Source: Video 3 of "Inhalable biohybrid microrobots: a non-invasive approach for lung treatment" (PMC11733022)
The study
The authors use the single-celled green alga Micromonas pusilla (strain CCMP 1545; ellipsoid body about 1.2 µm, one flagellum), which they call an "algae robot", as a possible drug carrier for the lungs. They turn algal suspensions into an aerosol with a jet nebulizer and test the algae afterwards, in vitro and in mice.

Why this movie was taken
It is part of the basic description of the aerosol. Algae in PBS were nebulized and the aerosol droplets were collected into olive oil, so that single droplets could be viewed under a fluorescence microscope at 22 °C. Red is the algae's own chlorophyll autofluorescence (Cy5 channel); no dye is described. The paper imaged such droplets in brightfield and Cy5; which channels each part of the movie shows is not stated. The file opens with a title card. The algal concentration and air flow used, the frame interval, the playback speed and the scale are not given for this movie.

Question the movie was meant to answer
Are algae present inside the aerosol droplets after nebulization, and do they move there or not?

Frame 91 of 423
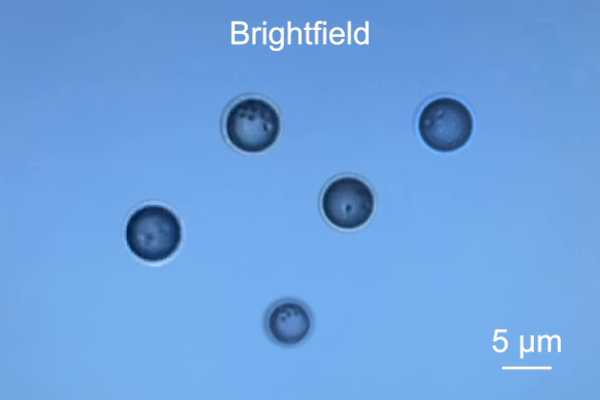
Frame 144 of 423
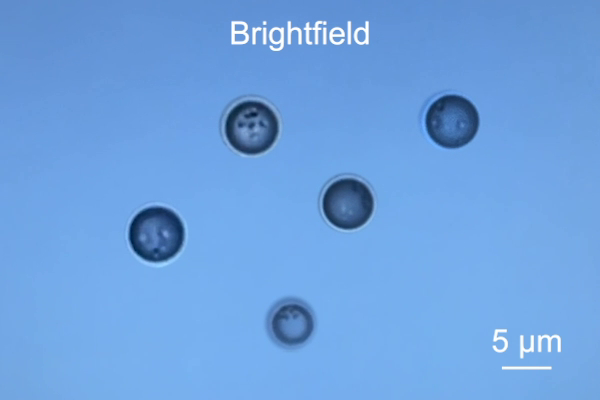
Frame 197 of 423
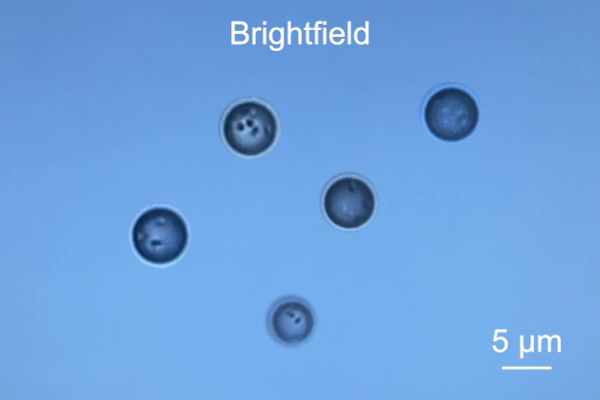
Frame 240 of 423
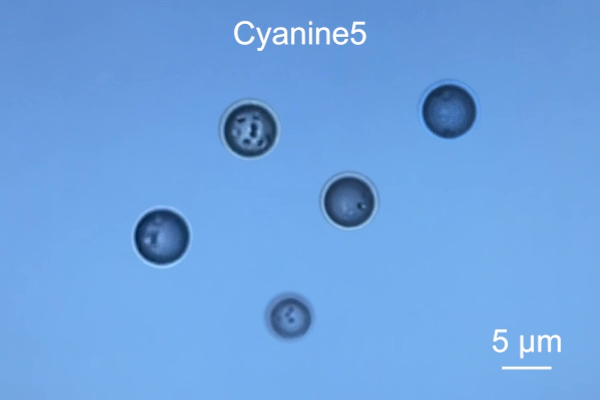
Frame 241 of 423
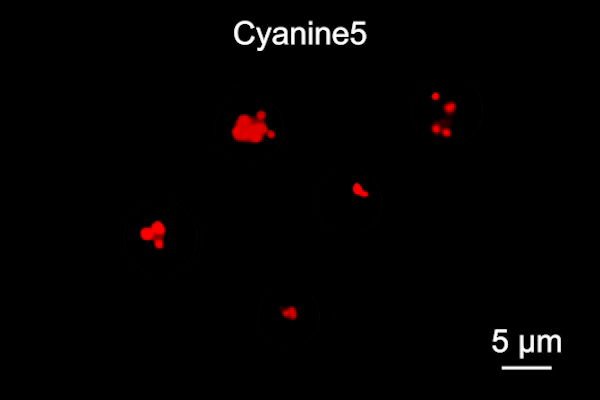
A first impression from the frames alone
Droplet drift seems too slow to drive the circulation of the cells. Seen: the upper-right droplet's edge cell, used as a droplet marker, shifts by about 2 µm over the 182 fluorescence frames, roughly 0.01 µm per frame. The notes put cell runs at about 0.1–0.17 µm per frame, around ten times faster. Known: in a clean drop translating through a fluid, internal flow is at most about half the drop's speed relative to that fluid. Thermocapillary flow in a free drop normally also makes it migrate. Inference: slip-driven or thermocapillary circulation is a weak explanation here, which favours motion generated by the cells, including flow they stir themselves. This ratio does not depend on the unknown frame interval. The gap is that oil velocity was not measured, so a droplet stuck to glass in moving oil could hide a larger slip.

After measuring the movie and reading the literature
Algae outpace their droplets; cause remains open
In four of five droplets filmed in oil, tiny algae move at least five times farther than their slowly creeping droplet over a few frames, so the creeping is unlikely to be stirring them, but the movie cannot tell swimming from ordinary thermal jiggling.

What would settle the cause is missing from this movie: oil tracers, killed-cell droplets and a frame interval. The claim below covers five droplets in one movie and says what does not move the algae, not what does.

When an alga-laden droplet sits in oil, its cells could be moved by flagella, by thermal agitation, or by flow set up as the droplet slides. The first reader argued that droplets drift too slowly for the last option.

The numbers hold, with limits. Circle fits in brightfield give drift of 0.003-0.016 µm per frame, in different directions. Cells tracked in the droplet frame (63 tracks) had fast runs, 90th percentile, of 0.06-0.145 µm per frame, but medians of only 0.03-0.075. At a lag of 3 frames, cells outpaced their droplet 5-17-fold in 4 of 5 droplets. The ratio falls with lag in 4 of 5. The upper-right droplet, the reader's example, is weakest: 3.1 down to 1.4, from four poor tracks.

The Cy5 half holds faint rings around the droplets. They move and shrink in straight segments and stop abruptly while brightfield radii are constant. They look like keyframed editing masks, an inference, and are not usable as outlines.

Flow inside a sliding clean drop is at most half its slip (established theory), so translation at the observed speeds is too weak in all five droplets. Oil speed is unmeasured; neighbours moving in different directions argue against droplets stuck in a uniform stream. Marangoni flow is only weakly tested, since a droplet near glass can circulate without migrating. My flow test missed a simulated vortex in 2 of 3 runs, and its values in the left and centre droplets (0.25, 0.26) do not exclude steady flow there.

The step to cell-generated motion is not established, because thermal motion was not considered. At an assumed 30 fps a free 1.2 µm sphere would move about as far as these cells at lag 10. Displacement grows faster than diffusion in 9 of 10 droplet/channel sets, exponent 1.4-1.8 against about 1 for simulated Brownian cells. But Brownian motion averaged over three to four frames, with repeats, gives 1.37-1.48, a simulated vortex overlaps too, and the movie shows signs of resampling. Sustained circulation is likewise unproven.

The paper says motility is maintained in droplets; Fig. 1c and Supplementary Fig. 6 are stills, and the authors told a reviewer that tracking there would be inaccurate. Algae and bacteria moving inside droplets are known, and theory expects a small swimmer barely to move its drop. What remains is a useful control on five droplets, not a discovery.

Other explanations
(1) THERMAL MOTION, missed by the first reader; about 35-40% as main cause. For: at an assumed 30 fps a free 1.2 µm sphere in water gives MSD 0.15 µm² at lag 3 and 0.50 at lag 10; measured 0.02-0.09 and 0.08-0.78, so size alone does not demand swimming. Video 1 cells in PBS step about 1.7-1.9 µm/frame, at 30 fps about 50-57 µm/s, near the paper's ~55, which suggests 30 fps for Video 1 only. Against: exponent above 1 unless frames were blended; blending is suspected, not shown.
(2) MARANGONI (thermal or solutal) FLOW; about 5-10%. Against: little migration and no visible shrinkage. For: a droplet near glass can circulate without migrating, so the drift ratio tests this only weakly. My steady-flow and pair-velocity tests gave left 0.25, top 0.02, bottom 0.11, centre 0.26, UR -0.05 in brightfield for 'same place, later', and -0.04 to 0.08 in Cy5. The low values carry no weight, since the simulated vortex was missed in 2 of 3 runs; the left and centre values are as high as the one vortex run that was recovered (0.21), so a steady flow there is not excluded.
(3) TRANSLATION SLIP OF THE DROPLET; about 5%, more in UR than elsewhere.
(4) STAGE DRIFT: rejected for brightfield; cells were measured relative to the fitted droplet.
(5) 'CIRCULATION' ITSELF not established: mean/rms signed rotation 0.00 top, -0.01 bottom, 0.09 UR, but 0.74 left and -0.43 centre, the last two from few tracks and possibly real turning.

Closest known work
PMC11733022 (source; opened in passages): same movie, asserts motility in droplets, no measurement there.
Nearest independent: PMC9683786 (opened in passages): single Chlamydomonas or Pyramimonas in water-in-oil droplets 40-200 µm wide swim and circulate at the boundary. Same: algae tracked inside drops. Differs: much larger drops held in traps, one cell each, different species.
PMC6841940 (opened in passages): magnetotactic bacteria in water-in-oil droplets make a vortex and move oil tracers. Same: cell-driven flow in a drop. Differs: magnetic field, tracers present.
PMC7892747 (opened in passages): theory; droplet speed from an enclosed squirmer vanishes with swimmer volume, so cells outrunning their drop is expected. No algae data.
The Chlamydomonas-in-liposome paper 'Chlamylipo' (Biophys Physicobiol 2026; opened in passages): enclosed alga propels a vesicle at 8.0 µm/s; membrane-bound, not an oil drop.
PMC6189759 (thermocapillarity review): search result only.
Left as new: only the drift-versus-cell comparison for M. pusilla in 5 droplets about 4-6 µm wide, without a cause.

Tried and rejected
Cy5 rings as droplet outlines: rejected, piecewise-linear and shrinking against a constant brightfield radius. Ring shrinkage as droplet shrinkage: rejected for the same reason. Steady-flow and pair-velocity tests: uninformative, the simulated vortex was missed in 2 of 3 runs. Frame-interpolation signature: only a weak 3-frame rhythm; duplicates suspected, blending not proven. Video 1 speed: linking gate of 4 µm makes it rough; Video 4 worse because every second frame was kept. Brightfield and Cy5 as one clip played backward: droplets reverse drift direction between parts, but not tested. All cell tracks were linked with a 0.41 µm/frame gate, which trims the fastest steps, and merging spots may bias the Cy5 tracks.

